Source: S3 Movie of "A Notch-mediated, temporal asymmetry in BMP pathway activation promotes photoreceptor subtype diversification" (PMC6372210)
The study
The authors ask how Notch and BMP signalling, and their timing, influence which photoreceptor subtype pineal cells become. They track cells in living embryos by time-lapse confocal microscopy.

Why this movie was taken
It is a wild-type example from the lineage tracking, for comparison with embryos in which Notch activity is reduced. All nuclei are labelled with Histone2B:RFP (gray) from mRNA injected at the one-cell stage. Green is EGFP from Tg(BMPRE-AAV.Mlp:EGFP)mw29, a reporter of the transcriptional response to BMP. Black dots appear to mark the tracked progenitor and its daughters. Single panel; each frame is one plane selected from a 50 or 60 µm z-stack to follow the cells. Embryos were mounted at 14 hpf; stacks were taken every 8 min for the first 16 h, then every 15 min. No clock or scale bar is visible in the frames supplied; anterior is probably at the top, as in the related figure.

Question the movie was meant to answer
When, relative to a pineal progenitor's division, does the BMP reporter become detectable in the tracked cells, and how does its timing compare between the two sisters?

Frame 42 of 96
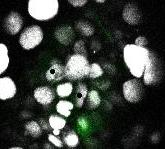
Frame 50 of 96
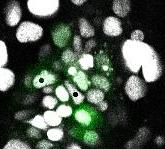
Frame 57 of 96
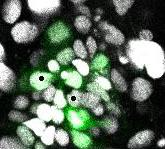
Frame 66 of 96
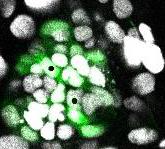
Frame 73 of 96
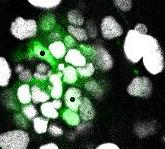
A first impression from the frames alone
Sisters reach comparable BMP-reporter levels about three hours apart. Seen: the anterior sister is faintly positive at frame 42 and clear by frame 46. The posterior one stays mostly gray through frame 62, reaches a similar tint near frame 66 and is clear by frame 73. Both are positive at the end. EGFP lag should affect both, so it does not easily explain the difference. Inference: the sisters may begin signalling at different times, or begin together but produce reporter at different rates. Different Notch state is one possible cause, unmeasured here. The onset near frame 42 coincides with a marked plane change, and neighbours overlap the posterior sister, so the exact gap is uncertain.

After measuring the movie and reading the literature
Sister cells switch on BMP reporter hours apart
In the one zebrafish pineal sister pair tracked here, one daughter shows the BMP reporter about three to four hours before the other, and the source paper itself published and timed this same pair.

A pineal progenitor divides near the start of this wild-type movie and its two daughters are followed to the end. The question is whether they switch on the BMP reporter together. In this one pair they do not.

What could not be tested comes first. There are no raw stacks, no second wild-type reporter movie, and no Notch, Smad or fate readout in these cells.

I tracked both dots and measured how much greener than gray each nucleus is, using pixels the display had not clipped. The anterior sister reads 29 at frames 46-49 and 57 at frames 58-61, while the posterior reads 11 and 21. The posterior rises after frame 66 and matches its sister by about frames 78-81. The anterior is higher in 20 of 20 measurable frames between 42 and 69, but in only 9 of 14 after frame 74.

The size of the lag depends on the threshold: 18-20 frames at 20-40, 6 frames at 10-15. At 4-8 the posterior crosses first, in a brief early blip next to a bright green cell.

Artefacts matter without explaining the order. The plane change at frames 41-46 dims nuclei, but anterior green starts up before most of it. A bright cell leaks green into the posterior sister's south side at frames 50-57. Clipping makes 'comparable final level' approximate.

The posterior sister's early weak green could mean a slow start rather than a late one. Against this, until frame 69 it outranks only 21-33% of surrounding nuclei, and reaches 60% after frame 78. I judge the slow-start reading unlikely but not excluded.

In the one reduced-Notch pair both sisters are green soon after division, at similar levels, one slightly higher in 17 of 23 frames. S1 and S2 have no green in the frames sampled.

The source paper reports this. Fig 6D-M is this division, with onsets at 378 and 612 minutes, a lag of 234 minutes; those panels resemble frames 44-45 and about 70. It counts 15 wild-type and 18 Notch-impaired pairs, with asynchrony after division predominating in wild type. Figs 5 and 8 and S6 Fig place Notch between Smad activation and reporter output. Nearest other work I opened is Notch-dependent sister asymmetry in zebrafish retina.

So the observation is right for this pair. 'Different onset of the reporter' is seen; 'different onset of signalling' and 'Notch did it' are untested here. It is the paper's headline result, so interest is low.

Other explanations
1. Common start near frames 38-45, slower rise in the posterior sister (about 8-10%). For: hinge fits to frame 62 start at 37.8 (slope 2.68/frame) and 39.2 (slope 0.79); the posterior reads 18-23 on all sides at frames 58-65. Against: those values lie in only the lowest 21-22% of surrounding nuclei, i.e. at tissue haze level, and the rank climbs to 60% only after frame 78; spill from the south at 46-57.
2. Plane or depth artefact (about 3%). For: mean red falls at frames 41-45. Against: rise begins before most of the fall, and the order lasts to frame 69 in 20 of 20 measurable frames.
3. Marker swap or tracking error (about 3%). Dots do not cross after frame 12; Fig 6 marks the same cells. Raw tracking not available.
4. EGFP maturation lag: shared by both sisters, cannot alone give a difference (established knowledge).
5. Equal final level as a display effect: partly true because of clipping.

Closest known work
PMC6372210 (source, opened): same division, same claim, with times. Nothing is left as new except a frame-by-frame trace and its threshold dependence.
PMC7679139 (opened, passages): zebrafish retina, live imaging; sisters differ in Ath5 reporter expression and Notch inhibition makes divisions symmetric. Differs: the Ath5-negative sister does not turn on later, and BMP is not the readout.
PMC9799969 (abstract only): Notch-differentiated sister spinal neurons; fate and circuit, not BMP timing.
PMC6733594 (abstract only): Notch controls Hedgehog response in spinal cord; not sister timing.

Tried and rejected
Whole-ring G-R as a level: high red clips green. Hinge fits for onset: unstable with window. Dim-pixel cytoplasm ring: few pixels, dominated by neighbours. Fixed gray-neighbour box: valid only about frames 64-68, contaminated at other times; replaced by ranking all segmented neighbours, whose segmentation is automatic and was not hand-checked, and whose anterior fractions count unmeasurable frames as zero, so I do not use them. S4 dot finder fails in frame 1, 25-30 and at the end; only frames 2-24 used. Earlier wording that S4 sisters 'rise together' was too strong: one is slightly higher in 17 of 23 frames.

